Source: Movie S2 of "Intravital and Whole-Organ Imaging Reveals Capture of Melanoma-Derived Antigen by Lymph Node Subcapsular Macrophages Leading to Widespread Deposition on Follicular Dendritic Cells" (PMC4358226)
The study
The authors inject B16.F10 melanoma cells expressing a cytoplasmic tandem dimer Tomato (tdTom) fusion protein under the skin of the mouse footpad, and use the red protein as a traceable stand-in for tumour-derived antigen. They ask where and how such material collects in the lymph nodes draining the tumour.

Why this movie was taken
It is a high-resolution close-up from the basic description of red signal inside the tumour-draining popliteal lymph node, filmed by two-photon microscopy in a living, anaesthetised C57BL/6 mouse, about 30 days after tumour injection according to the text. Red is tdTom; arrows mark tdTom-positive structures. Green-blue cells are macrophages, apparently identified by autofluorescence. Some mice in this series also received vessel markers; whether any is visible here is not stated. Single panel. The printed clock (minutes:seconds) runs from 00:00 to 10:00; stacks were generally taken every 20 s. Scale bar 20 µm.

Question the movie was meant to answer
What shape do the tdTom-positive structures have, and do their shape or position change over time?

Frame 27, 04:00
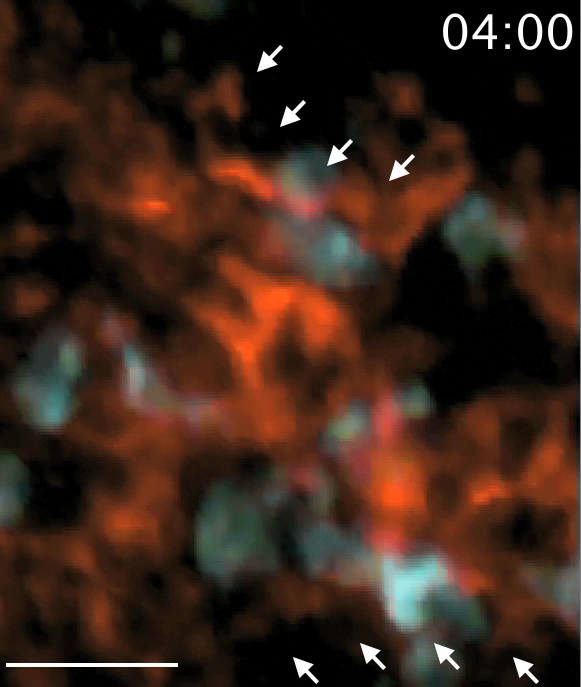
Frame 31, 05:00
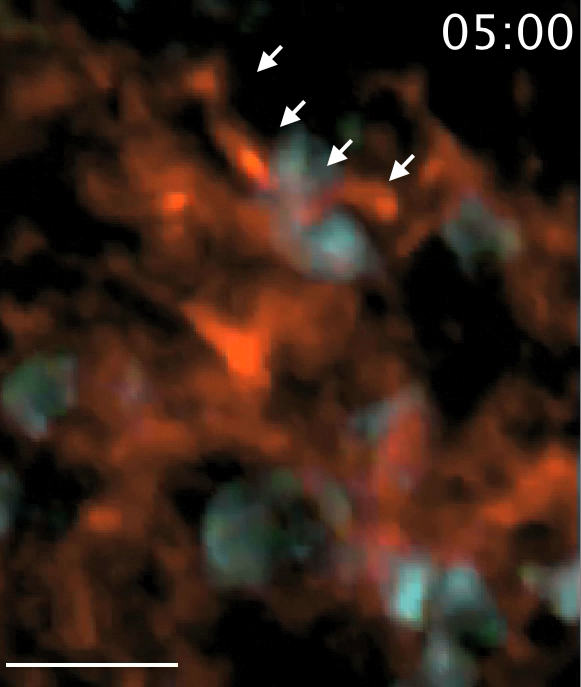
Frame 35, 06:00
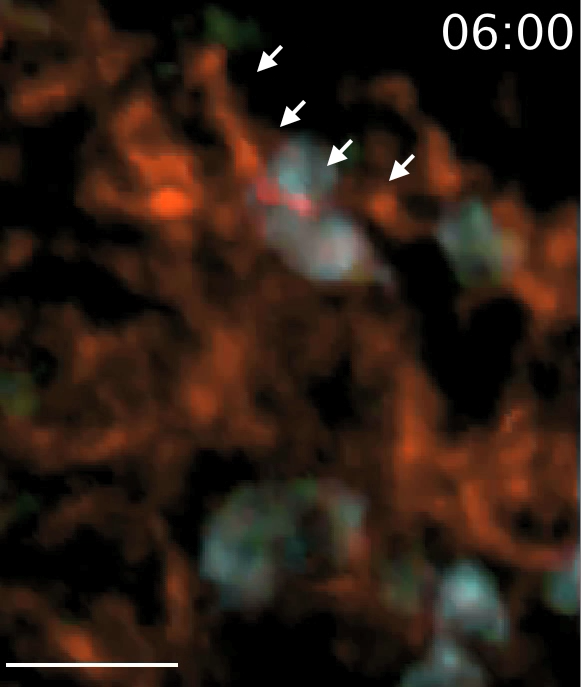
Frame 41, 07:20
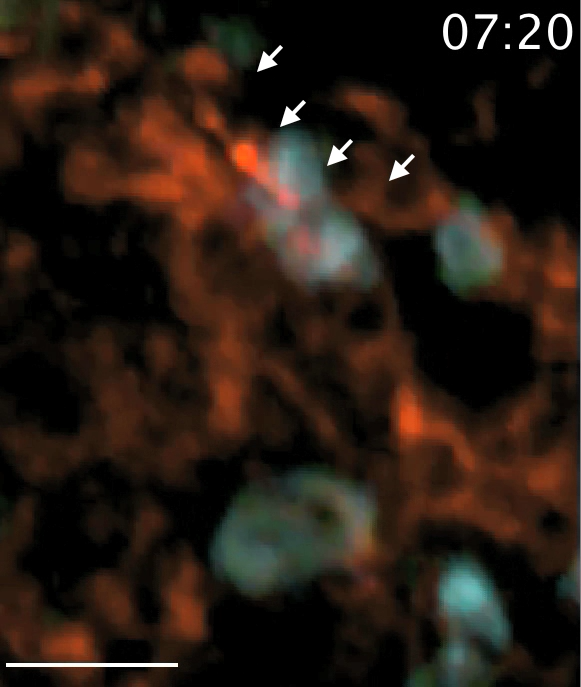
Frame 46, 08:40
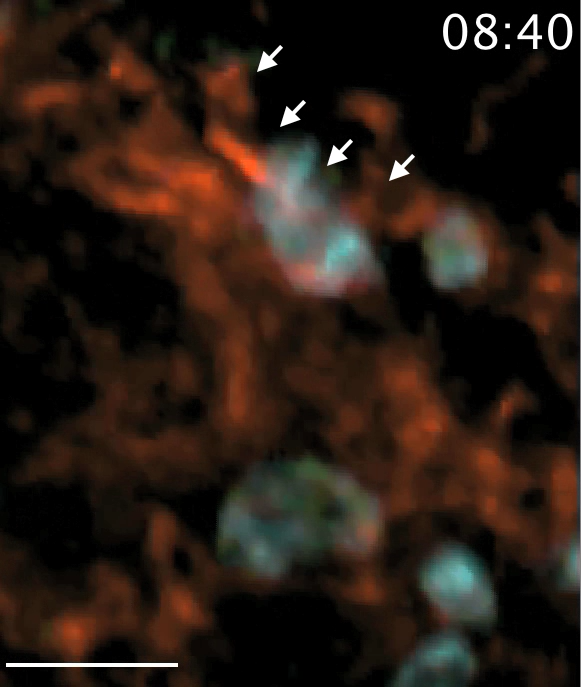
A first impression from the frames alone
A large macrophage profile appears to wrap a lymphocyte-sized dark space and then shows several dark inclusions, like a tingible body macrophage. Seen: at 04:00-04:20 a solid autofluorescent body sits beside a dim, dark-centred rim. By 06:00 the two form an arch. By 06:40 they make one closed oval of about 18 µm, whose interior fills at 07:00-07:20. From 09:00 to 10:00 it contains several small dark holes. The cell hardly moves, and its signal looks greener than that of the bright macrophages below it. Known: germinal-centre tingible body macrophages are large and largely stationary, sit within the FDC network and take up dying B cells. Inference: this may be a phagocytic cup closing on a dark cell within 2-3 minutes, followed by vacuolation. If so, the mesh would be an active follicle processing tumour-derived protein. Two touching cells, or one cell entering focus, could look the same.

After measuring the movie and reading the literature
One apparent macrophage engulfment, confounded by shifting focus
One large scavenger cell in a tumour-draining lymph node seems to close around a dark space, but neighbouring structures disappear from view over the same minutes and nothing marks the contents, so the movie cannot show that a cell was swallowed.

This report concerns one cell and one apparent event. The decisive tests, a raw z-stack and labels for cargo and cell type, cannot be run from the movie. A test of my own explanation came out weak and is given below.

The follicle holds a mesh of tumour-derived red protein that the authors place on follicular dendritic cells. In its lower part a solid body lies beside a dim rim at 04:00-04:20. They form an arch by 05:20-06:00, and a single outline of about 21 x 11 um with a dark hole from 06:40. That is seen.

Uptake of a cell is not shown. Between about 2:00 and 4:20 the space was crossed by signal continuous with a bright neighbouring macrophage, so it did not contain the same dark body throughout. The hole narrows to 3-5 um and then measures about 6 um again at the end. At most two holes are detected: one in 9 of 11 distinct frames, the other deep in 3 of 11. 'Several inclusions' is too strong.

Over the same minutes the surroundings leave view. Red falls from 129 to 53 in the centre and from 45 to 8 below the cell, with no change at top-left. A neighbouring macrophage fades from 183 to 13. Stacks were shallow. I infer that the lower tissue moved through focus, and that two profiles, or two lobes, were shown at another level.

Several measurements go against this. The largest change in the cell matches the lower field at 1 of 30 transitions. Over all 30 the relation is weak and not significant (Spearman 0.05-0.26). Late in the movie the lower field changes while the cell is stable. The upper half never shifts. The closed outline persists, as a single cell would. I therefore give re-sectioning about 50%, a resident vacuolated macrophage coming into view about 27%, and true engulfment about 13%.

In sampled frames of four other movies no closing was seen (0 of 4). Movie S3 has an oval macrophage in place for 20 minutes, with labelled B cells beside it in some frames; S4 has a similar body.

The nearest paper opened, PMC7614509, already describes stationary, round, vacuolated tingible body macrophages and their uptake of dying B cells. Only the tumour setting would be new. The source paper prints this profile in Figure 2B at 6:40 without comment; its other figures do not show it.

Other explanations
1. Resident vacuolated follicular or tingible body macrophage coming into view, no new uptake: about 27%. For: large, round, stationary, a hole found in 9 of 11 frames, and dark pixels deeper than in other macrophages in some frames (2nd percentile/mean 0.27-0.45 at frames 39, 41, 47 against 0.46-0.76); PMC7614509 describes such cells. Against: at most two holes, no vacuole, death or germinal-centre marker. It can be true together with the best explanation.
2. Phagocytic cup around a cell, then vacuolation: about 13%. For: arch-to-ring order in about 2 min, space of about 6 um, and weak synchrony with the field, which leaves room for a real local change. Against: space previously filled, hole about 6 um again at the end, no label on the contents, neighbours leaving view.
3. Hole is a non-fluorescent nucleus, or a lymphocyte lying in a fold: about 10%. For: 3-6 um size; in S3 labelled B cells lie against an oval macrophage in some sampled frames and not in later ones. Against: does not explain the arch alone.
4. General bleaching, gain or repeated frames: unlikely; top-left red is constant and duplicates were removed.

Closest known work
PMC7614509 (opened), nearest: intravital follicular and tingible body macrophages. Same: stationary; larger, rounder and vacuolated in germinal centres; processes catch dead-cell fragments; engulfment of apoptotic B cells is also described. Differs: reporter lines, labelled B cells and TUNEL, immunised or ablated follicles instead of tumour. Left as new: only the tumour-draining setting, and the engulfment is not shown here.
PMC8995528 (passages opened): tumour-derived GFP on FDCs of germinal centres in tumour-draining nodes. Makes a germinal centre plausible; no live macrophage uptake in the passages read.
PMC2276033 (abstract only): tingible body macrophages take up FDC-derived antigen.
PMC4358226 (source, opened): shows the profile in Figure 2B, uncommented.

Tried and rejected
Synchrony test: weak, so the focus-shift explanation was lowered from 65% to 50%. Thresholded area over time: splits the cell in several frames (57-181 um2), not used as growth. Block matching: shifts pinned at the search limit, no drift vector. Colour unmixing: unstable orange ratio, not used. Texture CV does not separate the target (0.16-0.37) from other macrophages (0.12-0.36), although its darkest pixels are darker in 3 of 7 frames. S3 oval cell: 100-166 um2, in place for 20 min, CV 0.14-0.24; its signal is GFP, so texture is not directly comparable. An earlier count of 8 of 12 frames for the main hole was wrong; the a check list gives 9 of 11.

